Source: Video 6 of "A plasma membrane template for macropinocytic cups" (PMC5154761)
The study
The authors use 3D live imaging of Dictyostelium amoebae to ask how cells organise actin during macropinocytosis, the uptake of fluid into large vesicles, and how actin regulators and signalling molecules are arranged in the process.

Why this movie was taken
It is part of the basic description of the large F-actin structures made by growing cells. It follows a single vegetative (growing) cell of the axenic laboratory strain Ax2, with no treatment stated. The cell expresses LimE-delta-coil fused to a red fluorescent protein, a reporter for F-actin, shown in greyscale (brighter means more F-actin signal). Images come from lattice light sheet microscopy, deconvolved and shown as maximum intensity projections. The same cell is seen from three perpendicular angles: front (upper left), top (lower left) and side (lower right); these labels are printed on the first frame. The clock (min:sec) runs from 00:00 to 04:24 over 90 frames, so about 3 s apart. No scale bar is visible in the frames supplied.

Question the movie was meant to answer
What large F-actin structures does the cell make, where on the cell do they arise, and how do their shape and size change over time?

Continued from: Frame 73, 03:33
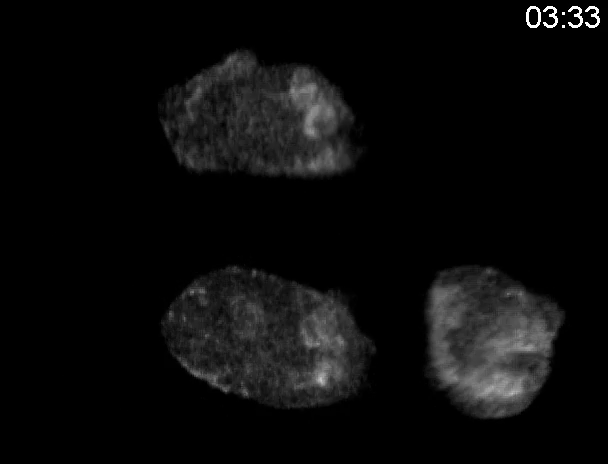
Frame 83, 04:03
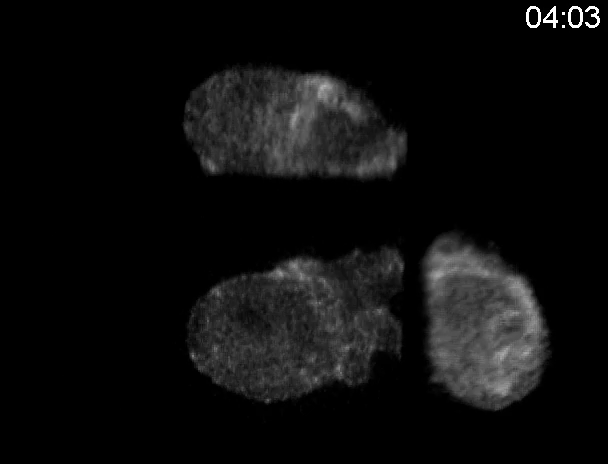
The cell is now moving as well as remodelling: it pushes a new front along the substrate while its rear draws in, probably by cortical contraction. F-actin against the substrate brightens to about 03:42, when it spans nearly the whole width of the cell in side view, then mostly fades by 03:54 to 03:57. Such a brief ventral patch probably seeded the new front. The basal protrusion extends by 03:42, carries spikes by 03:48, and widens with a weakly labelled lobe on one flank. Its straight-cut end from 03:54 is probably the edge of the imaged volume, so further advance there cannot be judged.

Above it, the C-shaped loop rounds into a compact ring by 03:42, then loses signal by 03:54. That fits closure and coat shedding better than the earlier open C did, but collapse remains possible.

F-actin meanwhile builds on the front's upper slope. By 04:03 a band arches across the cell, from the lobed flank over the top, with a dimmer region ahead of it. This may be the rear rim of a large cup, or old cortex left behind an advancing front. The tall knob has been resorbed completely.

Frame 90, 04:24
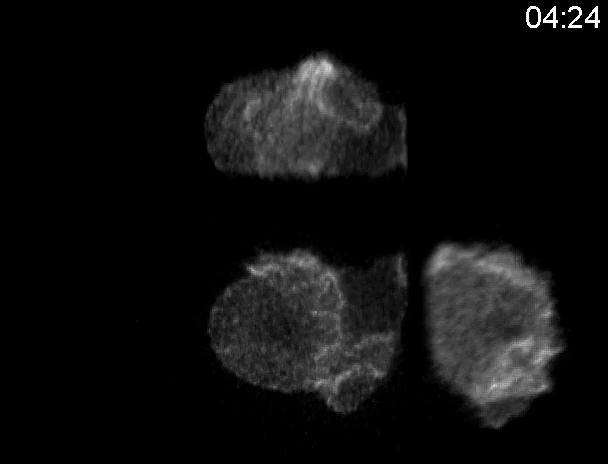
The cell ends the movie building new F-actin structures high on its front while the rear draws in. From 04:06 a bright peak rises on the upper surface, and by 04:21 to 04:24 ridges descend from it around a dim oval. A small looped lobe on the adjacent flank matches the oval from above, and parallel ridges appear there in side view, so this is probably a young or folding cup rather than a simple ruffle.

On the opposite flank, an F-actin sheet spreads rearward, its edge visible face-on by 04:21, probably by continued polymerisation at its margin. The arching band sharpens into a continuous border, which weakens my "old cortex" alternative. The front ahead of it thickens but loses basal F-actin; whether it is a cup interior or weakly labelled cytoplasm is unclear, because the volume cuts it off.

Over these minutes, the cell repeatedly made, reshaped and dismantled large F-actin structures, but fluid capture was never demonstrated.

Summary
Growing axenic amoebae feed by macropinocytosis: in other work, active Ras/PIP3 patches organise SCAR/WAVE and Arp2/3 at their edges, raising walls lined from lip to base by an F-actin scaffold that can enclose fluid (PMC7614961). LimE reports only the filaments. This cell continually built and dismantled large F-actin structures, usually several at once. A broad lateral structure, probably an open cup at first, flattened by 00:30 and lost most of its F-actin by 00:54 without visible closure. Two raised cups shrank by 01:18, one to a compact spot, while basal protrusions grew. One of these spread into a fan by 01:36, and its front became concave by 02:15. A pocket there narrowed to a ring at 02:27 to 02:33 and reopened. A tall, upward-opening cup stood there by 02:57, its walls drew together by 03:12, and it lost most of its F-actin by 03:30 and sank; whether it captured fluid or collapsed is open. The cell afterwards extended a new basal front, drew in its rear and raised another probable cup by 04:24. Local actin turnover probably remade these structures while cortical contraction rounded abandoned regions.

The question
The movie answers this partly. The cell makes open, walled cups, folded ruffles or sheets, and spiked basal protrusions. They arise on the flanks, along the substrate and high on the upper surface (00:00, 01:00, 02:03, 04:24), and new cups can develop from existing protrusions (01:36 to 02:57). They span a large part of the cell, and over roughly 10 to 60 s they spread, deepen, fold, narrow to rings or spots, or collapse (00:18 to 00:54, 01:00 to 01:24, 02:57 to 03:33). The three views establish position well, but projection overlap, the missing scale bar and the cut-off front limit shape and size. Sealing cannot be shown without a membrane or fluid marker; even in this study's own example of closure (Video 5), F-actin projections show a fading disc and no dark vesicle.

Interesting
1. Large structures can lose F-actin within a few volumes: the lateral face from 00:48 to 00:54, the rear wall after 03:03, the tall cup over about 12 s from 03:18. In other work failed cups most often lose PIP3 first and F-actin after (PMC7614961), so whole patches may switch off here too. The loss is clear; its cause is a guess. Adding PIP3 and fluid markers would separate failed cups from closed ones shedding their coat.

2. New structures often grow as others fade (01:03 to 01:24, 03:24 to 03:42), perhaps because they compete for actin or Arp2/3. My confidence is low, since several often coexist. Quantifying F-actin per structure, and ablating one structure locally while watching the others, would test this.

3. A weakly labelled flank lobe appeared outside an F-actin rim (about 02:51), gained a faint border, widened until 03:09, then shrank by 03:24. The rim left behind resembles a bleb scar, but blebs in confined Dictyostelium appear in under a second (PMC5051935), so about 20 s of growth favours a thin ruffle or cup wall; confidence is moderate. A membrane marker, faster imaging and myosin II inhibition would help distinguish them.

